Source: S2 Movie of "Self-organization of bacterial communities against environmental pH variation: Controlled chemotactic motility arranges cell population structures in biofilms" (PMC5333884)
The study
The authors grow colonies of wild-type B. subtilis strain OG-01 on the surface of nutrient agar at slightly different pH (mainly 7.4 and 7.0) and different peptone levels. They compare colony growth, measure cell motility in liquid with a capillary assay, and build a mathematical model of colony growth.

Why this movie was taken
It looks directly, under a microscope, at cells near the boundary of a growing colony at pH 7.0; a companion movie shows a colony at pH 7.4. Colonies were started from washed, growing-phase cells placed on the agar with a needle and kept at 35°C, basically on hard 1% agar. No stain or fluorescent marker is mentioned, so the colours do not report any molecule. There is a single panel, with no printed clock or scale bar. The optics, peptone level, colony age, frame interval and magnification are not stated for this movie.

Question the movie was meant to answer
What are the cells near the colony boundary doing on hard agar at pH 7.0; do any of them move, and if so, where and how?

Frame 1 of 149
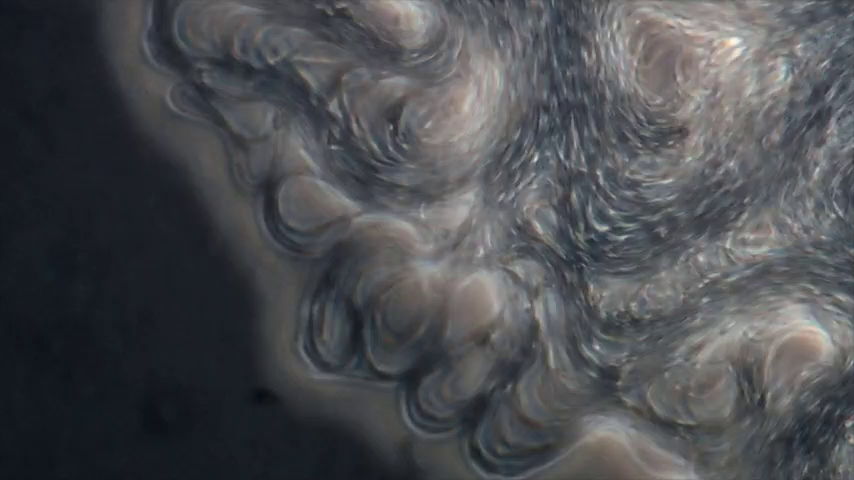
A *B. subtilis* colony is expanding over agar here, and two processes could shape its edge. Rods take up peptone, elongate and divide, and in other *B. subtilis* colonies daughters that stay joined form chains that buckle as growth stresses them (PMC6533293). Separated cells can also swim with rotating flagella, but only where there is enough liquid. Hard 1% agar usually holds too little surface water for swarming, so the colony would be expected to spread mainly by growth. The movie tests whether cells at pH 7.0 nevertheless move, and whether any movement reaches the boundary.

At this moment the colony has two differently organised zones. Behind a smooth, pale rim facing bare agar, which may be a thin margin of the colony, a fluid film or partly an optical halo, the outer cells lie in nested, rounded lobes, probably folded chains or tightly aligned bundles. Further inside, short, separate streaks align with their neighbours in curved lanes around smooth mounds. Dense swimmers can look like this, but so can packed rods whose alignment was set by growth or by earlier flow, and one frame cannot separate the two. With no stain, contrast reflects cell density, thickness and refraction, not gene activity.

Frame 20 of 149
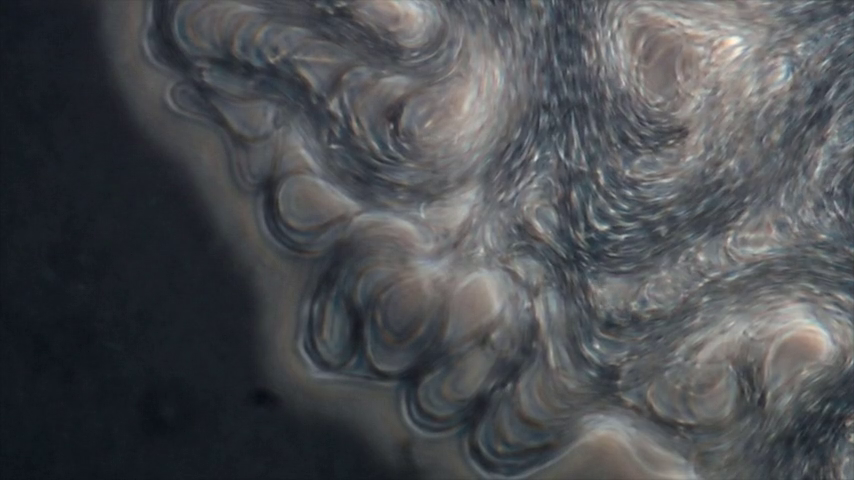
Most inner cells are as firmly held as those at the edge, and movement is restricted to small pockets among them. Once a slight drift of the whole view is allowed for, the streaks in the curved lanes keep their places rod by rod, just as the outer lobes do. Their alignment is therefore a packed arrangement, not a stream, and it may record how growth or earlier flow laid the cells down.

The clearest moving pocket is the granular strip between the two inner lanes. At its end nearer the colony edge, bright rod-sized spots shift along its wall and rearrange from one frame to the next, while the streaks just outside stay still. Weaker activity shows in a patch farther inside the colony and on the crown of the upper mound nearer the edge. Such sharply bounded change points to cells moving in wet gaps, probably by flagella, because a focus change would affect the neighbours too. Elsewhere in *B. subtilis* colony biofilms, channels near the expanding edge hold clusters of motile cells (PMC9486643).

The outer lobes and rim do not advance measurably. Any growth is too slow to show over this interval, and the trapped movement is not visibly pushing the boundary outward.

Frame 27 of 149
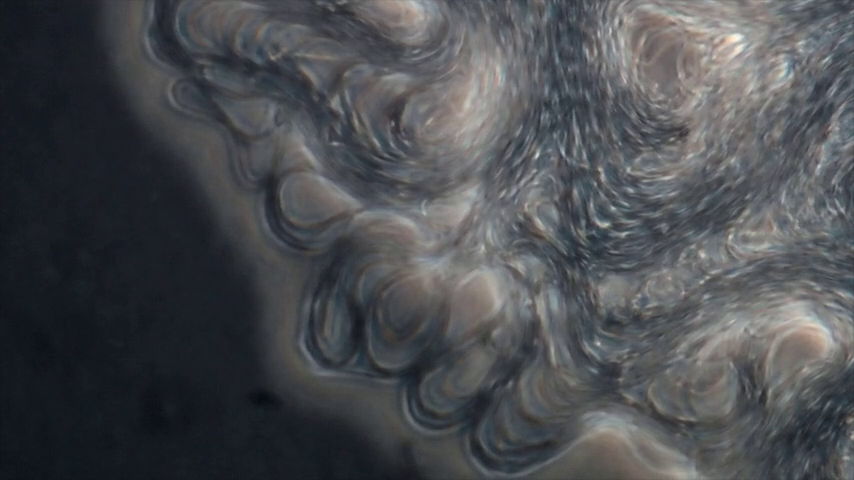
A rod at the foot of the large inner mound appears to move in place while the cells around it stay fixed. Over a few frames a bright, rod-shaped streak lying along the mound's lower margin turns and shortens into a compact spot. Its neighbours keep their positions, so this is probably a cell, or a small clump, rotating and tipping toward end-on in a gap with enough liquid to move. Growth would be too slow and would push the neighbours as well.

The lane that arches over the paired mounds shows no such replacement. Its streaks keep the same places and shapes as the mounds beneath it. Cells in the lanes, mounds and outer lobes thus share one state, packed and immobile, despite their different textures. The granular strip and the patch farther inside the colony remain active, so they are not slow traffic between streams: they are the motile sites. The outer lobes and rim do not change, and the movement stops short of the boundary.

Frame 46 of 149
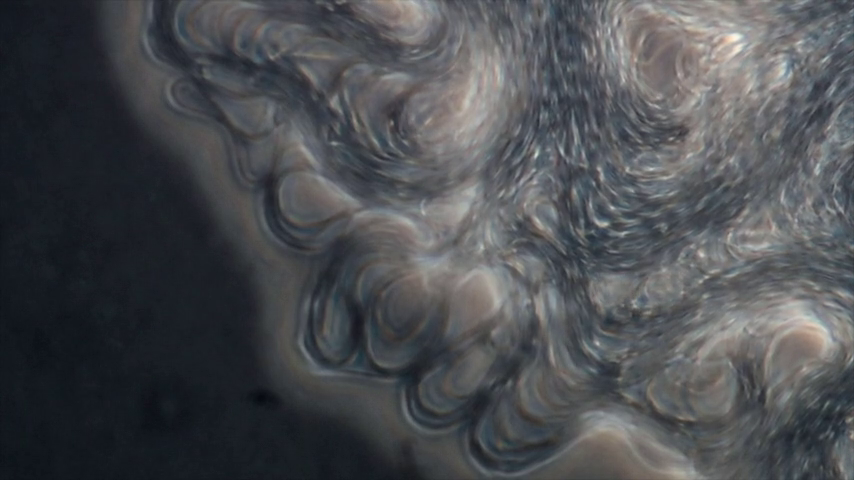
The motile pockets stay active while the packed framework around them holds, so this colony does not mix as a swarm does. In the granular strip, compact bright spots appear, shift slightly and vanish at both ends of the strip within a few frames. At the foot of the large inner mound, rods keep rearranging, and the crown of the upper mound nearer the edge has become more active along its outer margin. Between these sites the broad lane below the inner mound keeps its individual streaks in place.

Fixed lanes therefore need no explanation in terms of guided flow. The open question is why a few sites stay fluid. In other *B. subtilis* work, a few matrix-secreting, immotile cells nucleate stationary aggregates that trap swimmers, while cells outside keep moving (PMC9200279). Here the proportions are reversed, with small mobile groups enclosed by held cells, perhaps the last wet spaces in a mostly jammed colony. The outer lobes and rim still do not move.

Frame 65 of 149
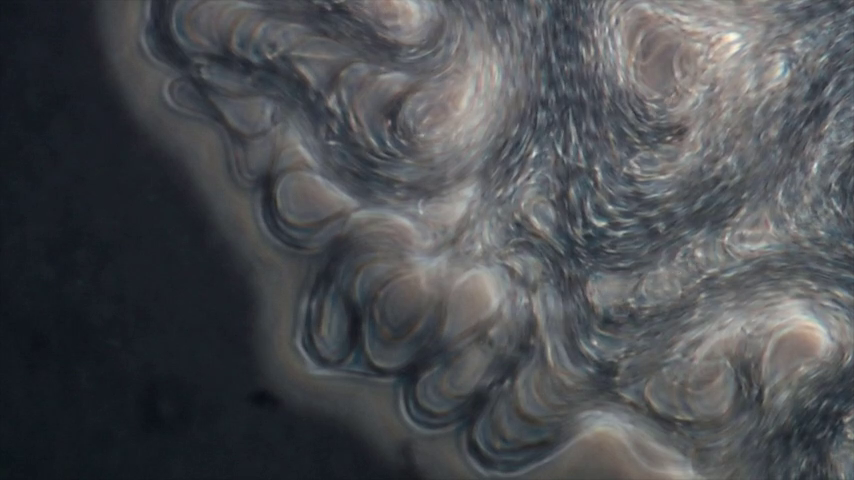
The junction where the inner lanes meet is held in place, so it is not dividing a stream. The rods that fan toward the broad curve, those lining the narrower passage toward the outer lobes, the forked bright pair and the small loop all keep their positions. Their branching is an alignment pattern, which packed rods could acquire as growing domains press on one another.

Movement continues where the packing is interrupted. On the crown of the upper mound nearer the edge, short streaks along the outer margin shift and are replaced within a few frames, while the mound's outline does not move. At the granular strip's end nearer the edge, bright patches along the wall also rearrange. These cells probably have enough liquid to swim or wriggle, but the surrounding rods leave them no visible route out.

Alignment and motility are thus separate properties here: the best-aligned cells are still, and some of the disordered, granular places are active. The outer lobes and rim still do not move.

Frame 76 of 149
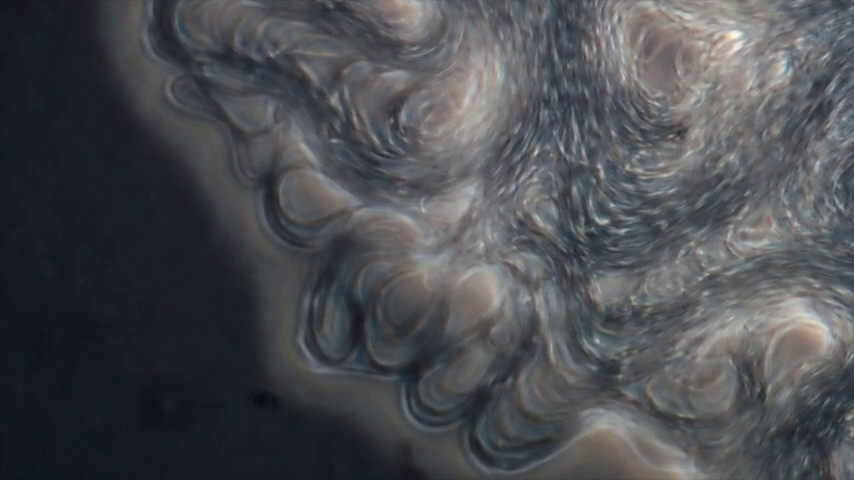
Cells are moving over or within the crown of the upper mound nearer the edge. Short streaks along its outer margin shift between successive frames, and a bright arc strengthens there at the end of the interval, giving the crown a coiled look, while the mound's outline stays fixed. The aligned rods just outside the crown do not change at the same time, so a focus shift would not explain it. Some rods are probably swimming or turning in a thin wet pocket on top of a packed base. They may follow the rounded margin, but no cell can be followed round it, so circulation is not shown.

The outer lobes are a useful comparison: their nested contours barely alter over the same interval, so cells there are much more tightly held. The forked streaks and small loop at the junction are equally still. The rim does not advance, so the movement in the mound stays within the colony.

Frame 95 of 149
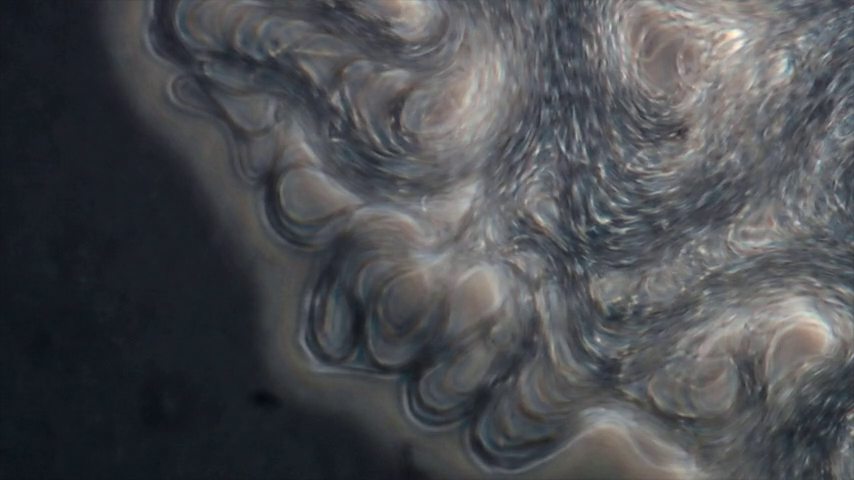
The trapped cells keep moving in the same pockets, with no new route or breakout. On the crown of the upper mound nearer the edge, the bright arc breaks up into shifting streaks, so the coil was a momentary arrangement of cells and not a lasting vortex core. A small nested patch at the upper side of the broad lane, below the large inner mound, has become slightly more active, with curved streaks forming and straightening. The lane itself, between and beneath the two upper mounds, keeps its streaks in place, including the forked pair.

Two cell states could underlie this coexistence. In other work, *B. subtilis* populations mix sessile chains with separated swimmers, and the sigma factor SigD drives both flagellar genes and the autolysins that part daughter cells (PMC13277317). The held majority may be rich in chains or in matrix makers, whose EpsE protein can also disengage the flagellar motor (PMC3000366). Too little liquid could equally immobilise capable swimmers. The outer lobes and rim still do not advance.

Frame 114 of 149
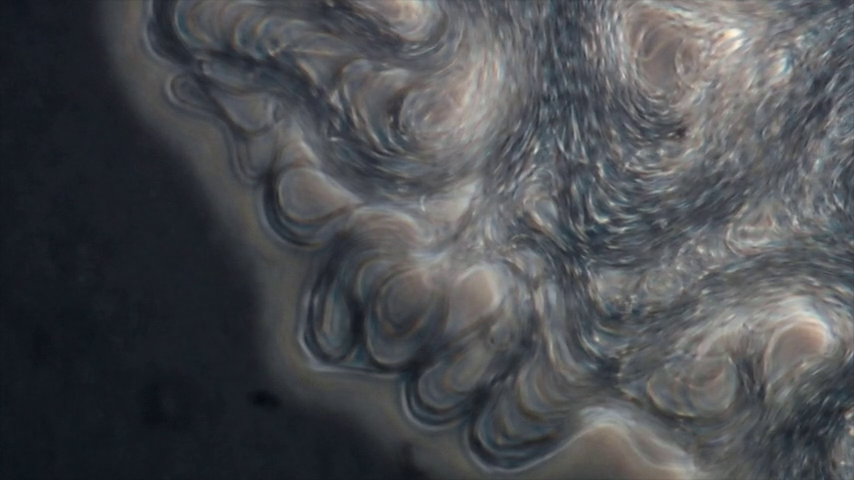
Activity in the granular strip rises, still without crossing its walls. At both ends of the strip, bright spots and short rods shift between frames, and late in the interval a rod-shaped streak moves along the wall nearest the colony edge. The lane arching over the paired mounds, the mounds themselves and the dark strands wedged between them hold still, so the cells there are packed, not directed around the pair.

A faint flicker of movement also shows in a small notch on the inner face of the outer lobe belt and at a few points in the passage leading to it. These are the moving sites nearest the edge, and even here the lobes in front stay fixed.

If flagella drive the motion, these cells must still be energised. Flagellar rotation uses proton flow through MotA–MotB, so continued movement would suggest that the trapped cells keep a proton gradient. One pH cannot show how acidity affects this.

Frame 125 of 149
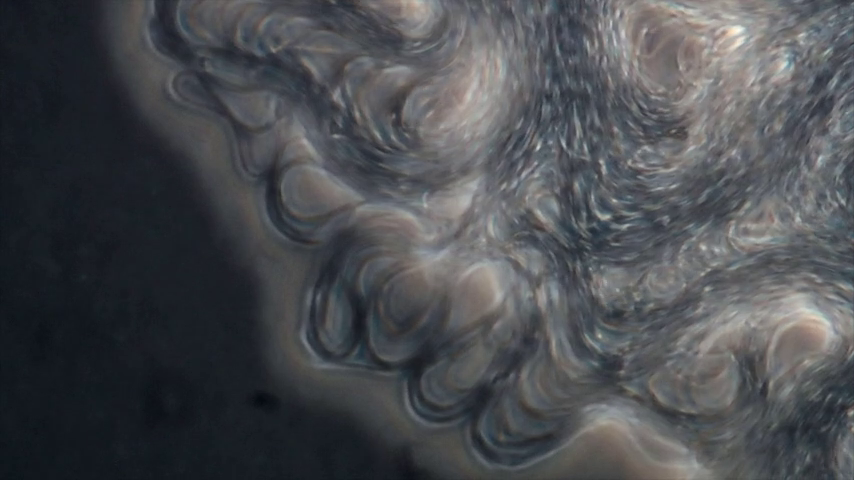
A rod in the granular strip can now be followed for several frames, and it moves without leaving its pocket. At the strip's end nearer the colony edge, a bright, rod-shaped streak shifts along the wall, brightens and swings from oblique to nearly parallel with it. A cell able to move but boxed in by neighbours would behave this way. The small nested patch below the large inner mound and the crown of the upper mound nearer the edge also keep changing.

The lane arching over the paired inner mounds, both mounds and the dark gap between them keep their streaks and outlines. The moving cells have not visibly worn these walls away. The held cells therefore probably cohere, through unseparated chains or perhaps the extracellular matrix that *B. subtilis* makes in other colonies. The whole view shakes more than usual late in this interval, but this moves every structure together. The outer lobes and rim hold, so no movement reaches the boundary.

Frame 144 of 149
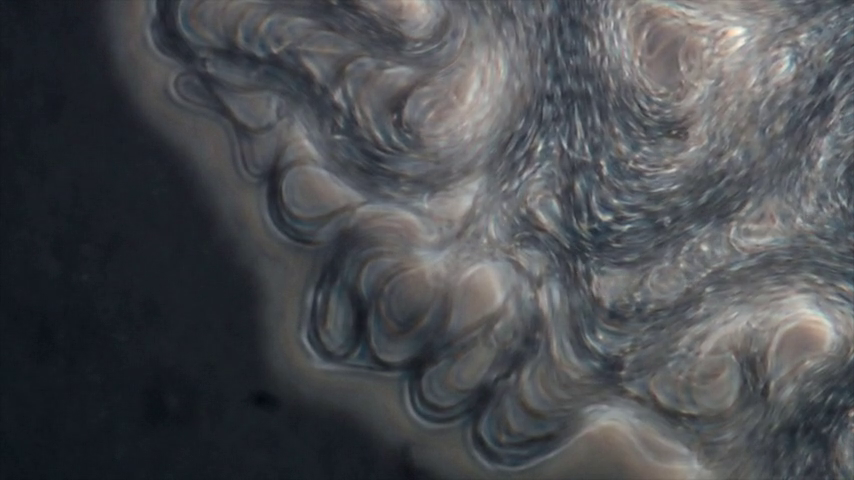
The colony ends this interval as it began, with moving cells confined to the same few pockets. In the nested patch below the large inner mound, hooked streaks form and then straighten. The foot of that mound, the granular strip, the crown of the upper mound nearer the edge and the patch farther inside also keep changing. The broad lane beyond the nested patch and the lane arching over the paired mounds keep their streaks in place, as do the outer lobes and rim. The motile cells therefore remain inside the colony, while no cell movement or advance is detectable at the boundary.

Several barriers could keep them there. Packed rods separate the pockets from one another, the lobes lie between them and the edge, and surface tension at the edge of any fluid would resist cells that got that far. In swarming *B. subtilis*, the surfactant surfactin weakens that resistance and lets colonies expand (PMC4616241), usually on softer, wetter agar. Internal motility thus need not produce outward spread here, though slow growth could still extend the edge over longer times.

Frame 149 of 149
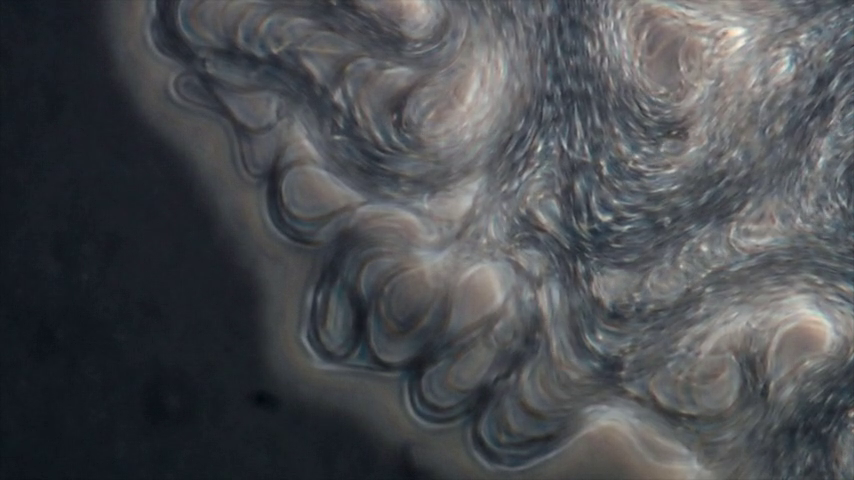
The trapped cells are still moving in the last frames, and the colony around them has not reorganised. Streaks on the crown of the upper mound nearer the edge and in the nested patch below the large inner mound change from frame to frame by two to three times as much as the aligned rods in the lanes. Where the lanes meet, the forked bright pair, the small loop and the surrounding streaks keep their places.

The stillness of the packed cells also bears on growth. *B. subtilis* typically doubles in roughly half an hour in rich medium near 35°C, and elongating chains would push and buckle their neighbours. The unchanged folds and spacing suggest that the clip is short compared with a generation, or that these cells are growing slowly, so it cannot rule out growth-driven expansion.

Packed and mobile cells thus coexist to the end. Movement is confined to pockets in the interior, with none detectable at the boundary.

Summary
A *B. subtilis* colony can spread by growth and division, or by flagellar swimming where there is enough liquid. Here almost the whole colony is packed and still. At the edge, cells form nested, rounded lobes behind a smooth pale rim; inside, short rods align in curved lanes around mounds. Once the slight drift of the whole view is removed, the lobes, mounds, lanes and individual lane streaks keep their places from frame 1 to frame 149. Movement is confined to small, sharply bounded pockets covering roughly a tenth or less of the interior. The main ones are the granular strip between the lanes, the crown of the upper mound nearer the edge, the foot of the large inner mound with a nested patch below it, and patches farther inside. Rod-sized features there shift, turn, appear and vanish throughout, for example at frames 22–28 at the foot of the inner mound and 114–123 in the strip. Neighbouring streaks do not change with them, so focus flicker is an unlikely cause. The rim does not measurably advance. Real time is unknown.

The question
The movie answers this largely. On hard agar at pH 7.0, most cells near the boundary do not move, including the well-aligned rods of the inner lanes. Some cells inside the colony very probably do move, as confined jostling, turning and short shifts within pockets that persist from the first frames to the last. No stream links the pockets, and no long-range travel can be seen. The site nearest the edge is a weak one in a notch on the inner face of the lobes; the lobes in front of it and the boundary stay still. The movie does not establish speed or the flagellar mechanism, and cannot exclude slow growth. The companion movie at pH 7.4 also shows small changing patches in a largely held interior, but its camera movement and contrast differ, so it does not support a comparison of how much cells move at the two pH values.

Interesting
1. The best-aligned cells are still, whereas disordered, granular places are active. Swirl-like alignment therefore does not show swimming; it may record growth stress or earlier flow. Confident of the pattern, unsure of its origin; time-lapse from the founding cells, with a *hag* (flagellin) mutant, would test it.

2. Motile cells seem trapped in pockets by packed neighbours. In other *B. subtilis* colonies, channels near the expanding edge host motile cells (PMC9486643), and matrix-secreting cells can nucleate aggregates that trap swimmers (PMC9200279). The pockets here could be wet gaps, groups of SigD-active cells, or both. Moderately sure of trapping; paired *hag* and matrix reporters, tracer beads and a *motA* mutant would separate these.

3. A smooth pale rim lies ahead of the lobes throughout. It could be a fluid film, perhaps holding surfactin or matrix, that motile cells do not enter. Low confidence, because an optical halo could contribute; tracer beads, interferometry and a surfactin-deficient *srfAA* mutant would test it.

